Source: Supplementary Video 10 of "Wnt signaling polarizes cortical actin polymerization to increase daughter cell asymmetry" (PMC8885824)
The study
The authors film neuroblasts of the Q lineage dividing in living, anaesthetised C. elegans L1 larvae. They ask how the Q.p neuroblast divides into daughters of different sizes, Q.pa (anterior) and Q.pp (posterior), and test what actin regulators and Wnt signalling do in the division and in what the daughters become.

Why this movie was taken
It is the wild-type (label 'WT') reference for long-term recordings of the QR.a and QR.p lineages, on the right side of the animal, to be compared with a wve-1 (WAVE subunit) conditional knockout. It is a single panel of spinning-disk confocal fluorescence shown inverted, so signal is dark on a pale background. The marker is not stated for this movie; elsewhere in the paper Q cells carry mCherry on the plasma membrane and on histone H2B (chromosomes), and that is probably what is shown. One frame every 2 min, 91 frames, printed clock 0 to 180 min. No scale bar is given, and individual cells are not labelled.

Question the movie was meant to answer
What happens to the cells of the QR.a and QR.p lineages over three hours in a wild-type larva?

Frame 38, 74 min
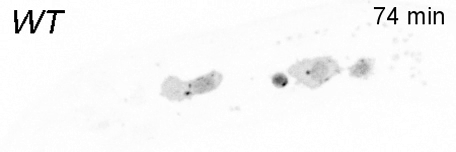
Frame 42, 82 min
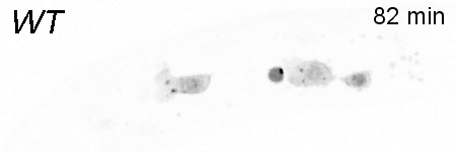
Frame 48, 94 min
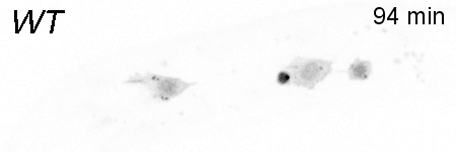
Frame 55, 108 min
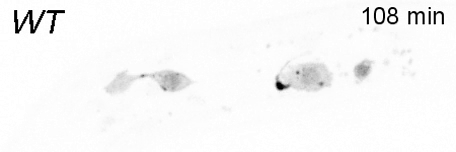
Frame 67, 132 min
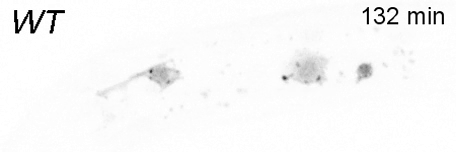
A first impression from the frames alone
QR.pa stalls for about an hour against dying QR.aa and gains headward ground again only after the corpse is gone. Seen: QR.pa's front reaches QR.aa at about 74-82 min. Its nucleus then makes little headward progress until about 144 min, while QR.aa condenses, breaks up and disappears. Between about 144 and 168 min the nucleus moves headward, and between 148 and 168 min QR.ap's cell body barely moves, so whole-animal drift does not explain all of it. Inference: the dying cell, or the neighbour clearing it, may block or hold a migrating cousin, and clearance may release it. A programmed pause before QR.pa's division, or a coincidence of timing, is equally possible in one animal.

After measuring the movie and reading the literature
Migrating cell's halt beside dying cousin, probably scheduled
In one normal larva a migrating nerve-precursor cell halts for about an hour beside a dying cousin and then shifts a little further; because such a halt before division is already known, and in the one mutant movie the same cell passes its (surviving) cousin and halts later, the dying cell is probably not the cause, but no movie here tests that directly.

What cannot be tested here comes first: whether QR.pa would halt with no QR.aa in its way, in wild type, or with a persistent corpse. There is one larva per genotype and no marker of the known stop signal.

Seen, in 1 of 1 wild-type larva: QR.pa migrates headward at about 1 px/min until 80 min, almost stops until about 138 min, then moves again. The gap to its small cousin QR.aa closes at 74-82 min, just as the halt begins. The halt is not drift: relative to the parked QR.ap, QR.pa gains nothing from 100 to 144 min, then 0.45 px/min, and an anterior granule does not share the motion. The restart is short and almost as dorsal as headward. Its interval, 131-144 min, straddles the loss of the last QR.aa fragment at about 142 min, so the order is unresolved. QR.pp vanishes minutes later.

Cause, untested: in the wve-1 movie QR.aa survives. QR.pa slides round it and crosses its position near 60-66 min at nearly 2 px/min, 1 passage of 1. It stops later, by about 132 min, far from QR.aa. So a halt needs no QR.aa, and QR.aa as an obstacle does not force one. Three results go against a simple clock. The two halts come at different ages. Both are beside a cell ahead, QR.aa or QR.ap, so halting on contact remains open. And wve-1 makes QR.p divide evenly, which in pig-1 mutants lowers the stop signal in QR.pa; the mutant is an imperfect control.

The literature supplies the ordinary account: QR.pa migrates a short way "but then stops to divide", and timed mig-1/Frizzled is necessary and sufficient for the stop, whatever the position (PMC10259474). mig-1 in QR.pa is unchanged in ced-3 larvae, where cells do not die. I therefore favour the scheduled stop, about 60%, as an inference. The restart is less well explained. The wve-1 QR.pa also moves dorsally at 108-144 min without corpse clearance, but this later reverses in the image and has no headward part, so repositioning before division is only a suggestion.

The source paper prints this movie in Fig. 2e but neither mentions nor plots the halt in the text and figures I opened. The halt itself is ordinary; what is left as new is its coincidence with a dying cousin in one larva. Tracking QR.pa in several wild-type, ced-3 and ced-1 larvae would decide it.

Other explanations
1. Dying QR.aa (or the cell engulfing it) blocks or holds QR.pa and its clearance releases it: about 13%. For: onset at contact, restart near loss of last fragments. Against: passage of a living QR.aa in 1 of 1 wve-1 movie; restart is oblique dorsal; restart may precede final clearance. Untested: a dying QR.aa in any second animal.
2. General halt on meeting any cell ahead, not specific to death: about 12%. For: 2 of 2 halts are beside a cell (QR.aa in WT, QR.ap in wve-1). Against: wve-1 QR.pa passes QR.aa; WT QR.ap also gets past QR.aa, though only moving fast after about 44 min, and that is its newborn sister; Fig. S5c shows apr-1 QR.pa in metaphase far behind QR.ap with nothing drawn in contact ahead.
3. The restart is rounding and repositioning before mitosis, the coincidence with clearance being chance: about 10% as a separate account, and compatible with the best explanation. For: -0.60 px/min dorsal in WT; wve-1 QR.pa also goes dorsal, -0.54+/-0.13 px/min at 108-144 min, -0.39+/-0.17 relative to QR.ap, with no corpse being cleared. Against: in wve-1 this reverses in image coordinates at 144-180 min (+0.375+/-0.05; relative to QR.ap -0.02+/-0.09), and there is no headward restart there; division is not filmed in WT.
4. Release from QR.pp: about 3%. For: QR.pp breaks up at 150-154 min. Against: the visible thread is lost at about 100 min.
5. Drift, focus or tracking: about 2%. For: blur at 126-146 min. Against: QR.ap and an anterior granule do not share the motion.

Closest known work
Nearest: PMC10259474 (opened). Same: QR.pa stops, then divides; timed mig-1 sets the stop. Differs: measured by smFISH and cell position; passages read give no contact with QR.aa and no late restart. Left as new: the coincidence of the halt with contact with a dying cousin, and the restart near clearance, in one larva. 
PMC10238922 (opened): QR.pa stops on expressing mig-1 and divides. 
PMC4749177 (opened): time-lapse of the QR lineage; read passages stress QR.a/p and report a roughly twofold delay under imaging with a similar transgene. 
PMC12956130 (opened): mig-1 up again in Q.pa. 
PMC6307821 (opened): short AP and DV moves of QR.paa/pap. 
Not opened, titles and abstracts only: corpse clearance and migration papers; none described a corpse stalling a migrating cousin.

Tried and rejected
Cumulative background registration: front and rear of the larva drift by different amounts in the first 60 min, so QR.ap and a single granule were used instead. Granule track grA swaps spots after 140 min and was not used. First wve-1 QR.pa track sat on QR.aa before frame 32; replaced by nuclear maxima, chosen by hand for the fits. High-gain view went white. My first account gave the scheduled stop 80%; lowered to 60% after finding that both halts are beside a cell ahead and that wve-1 may weaken the timer. Other movies are described as filming Q.p cytokinesis, not the later lineage, and were not opened.

